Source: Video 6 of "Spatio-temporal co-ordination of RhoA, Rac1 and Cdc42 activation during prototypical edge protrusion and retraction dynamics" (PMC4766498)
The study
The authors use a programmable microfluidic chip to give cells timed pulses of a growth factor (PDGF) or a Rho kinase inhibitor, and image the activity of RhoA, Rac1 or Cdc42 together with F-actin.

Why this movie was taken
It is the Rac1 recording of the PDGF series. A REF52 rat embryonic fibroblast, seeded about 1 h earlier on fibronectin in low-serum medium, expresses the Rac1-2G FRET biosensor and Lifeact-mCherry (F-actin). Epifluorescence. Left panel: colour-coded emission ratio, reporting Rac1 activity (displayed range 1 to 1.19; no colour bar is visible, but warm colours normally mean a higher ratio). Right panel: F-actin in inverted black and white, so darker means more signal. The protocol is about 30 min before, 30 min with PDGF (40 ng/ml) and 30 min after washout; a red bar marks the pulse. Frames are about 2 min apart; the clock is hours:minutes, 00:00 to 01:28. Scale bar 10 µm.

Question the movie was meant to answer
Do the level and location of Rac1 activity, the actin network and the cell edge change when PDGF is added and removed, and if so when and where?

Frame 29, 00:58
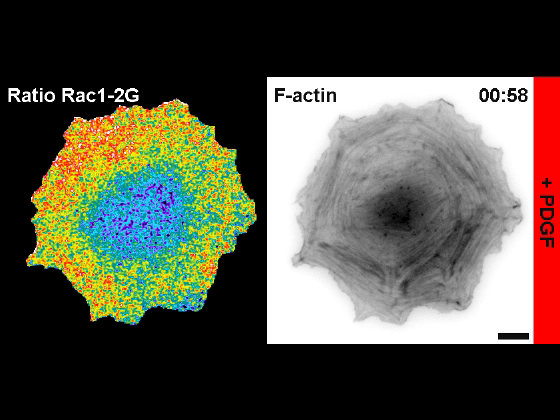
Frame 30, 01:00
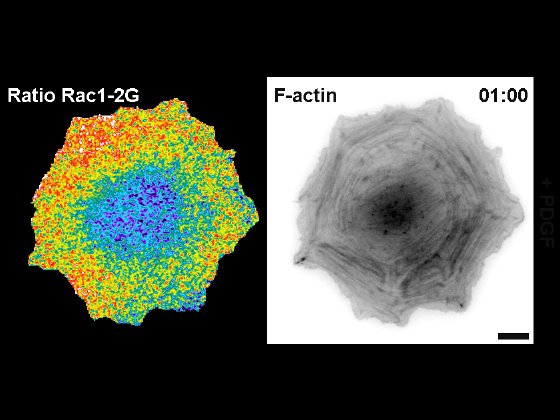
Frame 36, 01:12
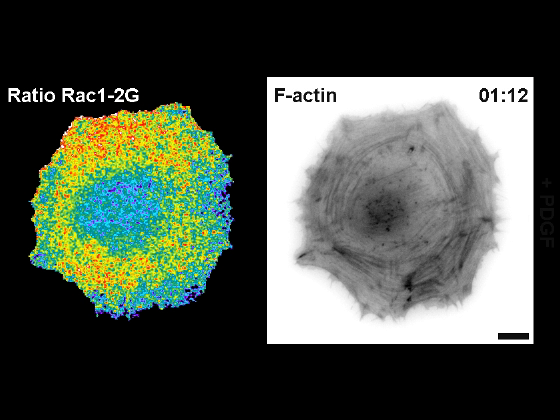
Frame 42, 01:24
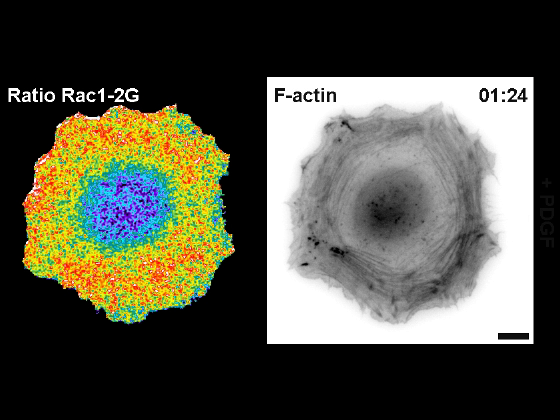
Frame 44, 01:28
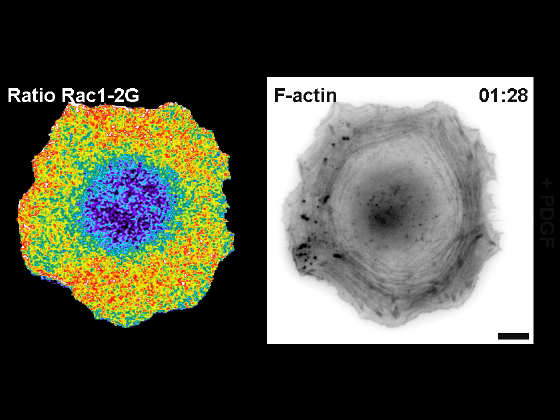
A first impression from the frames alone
Rac1 activity and protrusion rebound after PDGF washout. Seen: about 10-15 min after the PDGF marker goes off, peripheral Rac1 has fallen and the edge has withdrawn. Rac1 then jumps at 01:18, before area is regained, and by 01:22-01:28 the periphery is nearly as active as in mid-pulse, with area back to its washout value. Known: ligand removal should let receptor signalling and Rac1-GTP decay, and Rho-Rac or adhesion feedback can oscillate. Inference: the pulse may have moved the cell into an excitable or bistable spreading state that no longer needs ligand. Residual or recycled ligand, or ordinary spreading, could also explain it. Only one cycle is visible.

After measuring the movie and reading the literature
Cell edge reactivates after growth factor is removed
In one cell, the edge drew back after a growth-factor pulse ended and about 16 minutes later regained Rac1 signal and spread again; the cause is untested, the apparent sudden jump is mostly a whole-cell signal step, and only one of three other testable PDGF cells re-extended.

The cause of this rebound is untested: there is no receptor inhibitor, no dextran trace for this cell, and no second PDGF Rac1 movie. What follows is one cell and one event.

When PDGF is removed, a fibroblast pushed outward by it should lose edge Rac1 activity and retract. This cell does so, then turns round. F-actin area falls from 36589 px at 01:04 to 34050 at 01:16 and climbs to 38270 at 01:28; the ratio mask agrees. Edge signal relative to the centre, which cancels uniform changes, drops from 0.258 to 0.046 and ramps to 0.396, near its mid-pulse 0.430. Part of that ramp is a falling centre; the uncorrected edge reaches 0.746 against a pulse peak of 0.826. The core observation stands.

Two details do not. The 'jump' at 01:18 is mostly a change of the whole cell, reversed at 01:20 and repeated at 01:22, with a similar drop at 01:06. I could not identify its cause. Corrected, recovery is gradual and starts with area growth; over the response, area change precedes edge signal by about two frames. Also, signal and area recover in different places. Signal returns most on the right and bottom, where it had collapsed. Of the area regained, 61% lies from top to left, where little had been lost; yet the lower-left and bottom sectors did retract and refill.

Among three other testable PDGF movies, one re-extends: S5 gains 10-11% about 16-24 min after washout, loses it, and extends again. S1 keeps shrinking, and S7 gains at most 3.6%. The Rac1 cell given Y-27632 shows no rebound.

The text read speaks only of retraction. The paper's kymograph of this cell continues, unlabelled, with Rac1 warm again and the edge turning. Mean PDGF area in 12 cells drifts up late, within error bars. Figs 2, 3, 5, 6 and S2 were not opened as images.

My best guess, at about 45%, is another protrusion round in a still-spreading cell, using Rac-Rho cycling known elsewhere (PMC10724141; PMC8942371). Against it, late growth is much faster than pre-pulse drift and two of three other cells lack it. Residual ligand is the main rival: dextran clears in 2 min in one example but may linger in another. A pulse-made bistable state fits poorly with the collapse at 01:16. Receptor inhibition at washout, mock pulses and longer recordings of many cells would decide.

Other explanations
1. Residual or returning PDGF, or continued receptor signalling (about 28%). FOR: the late peripheral pattern and speed resemble the PDGF response; faint apparent residual dextran after the PDGF pulse in Fig. S1D, by eye. AGAINST: Fig. S1B shows dextran dark by 01:02; residual ligand alone predicts decay, not a minimum at 01:16 then recovery. PDGF may stick to PDMS where dextran does not (inference, untested).

2. Ratio, focus or illumination artefact (about 10% for the whole Rac1 rebound; about 85% for the abruptness at 01:18). FOR: near-uniform steps at 01:06, 01:18, 01:20, 01:22; falling centre contributes to the corrected rise. AGAINST: area is seen independently in F-actin; edge-minus-centre ramps over six frames; laser autofocus was used. Thin-edge ratio bias cannot be excluded; raw channels and an inactive Rac1-2G control are absent.

3. Pulse-induced excitable or bistable ligand-independent state (about 10%). FOR: renewed edge signal with the bar off. AGAINST: simple bistability predicts persistence, not loss of most edge contrast by 01:16; no recovery in S1, S7 or S9; one event, cut off by the end of the movie.

Remainder (about 7%): other causes.

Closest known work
Nearest opened: PMC4766498 (source, opened): same cell; reports the retraction-phase Rac1 fall and plots, without comment, the start of the return.
PMC10724141 (opened, passages): Rac coupled to protrusion, Rho to retraction, in cycles that are spontaneous or follow growth factor, in A431 cells; same link, no ligand washout, different cell type.
PMC8942371 (opened, passages): Rac1-GTP rises before protrusions and cycles through nadirs and peaks; local and faster, no washout. Its Rac1-first order is not what I measure here at 2-min sampling.
Abstract only: PMC7380942 (Rac1/Rho oscillations at the front); PMC4802415 (bistable, history-dependent Rac1/RhoA under PAK inhibition); PMC10014943 and PMC5436877 (models with Rac-Rho-adhesion feedback).
What is left as new: only the timing, a whole-periphery Rac1 recovery about 16-28 min after PDGF washout, in one cell. No paper describing it was found in 8 searches.

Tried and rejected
Rac1 jump at 01:18 as a real event: rejected as mostly a whole-cell step that reverses at 01:20. Rac1 leading area: not supported. Duplicate frames: none; clock read in every frame, one 4-min gap at 00:44-00:48. Ratio-threshold masking artefact: rejected, the F-actin mask agrees. Gross defocus as the cause of the steps: F-actin sharpness is 3.9-4.3 over 01:16-01:22, so their cause is not identified. Misread retraction fibres in S5: its rise persists at two F-actin thresholds and thin veils are visible. Stage drift was not measured separately; the centroid moves left by about 11 px from 01:04 to 01:28, which may add to the left/right asymmetry but not to total area.

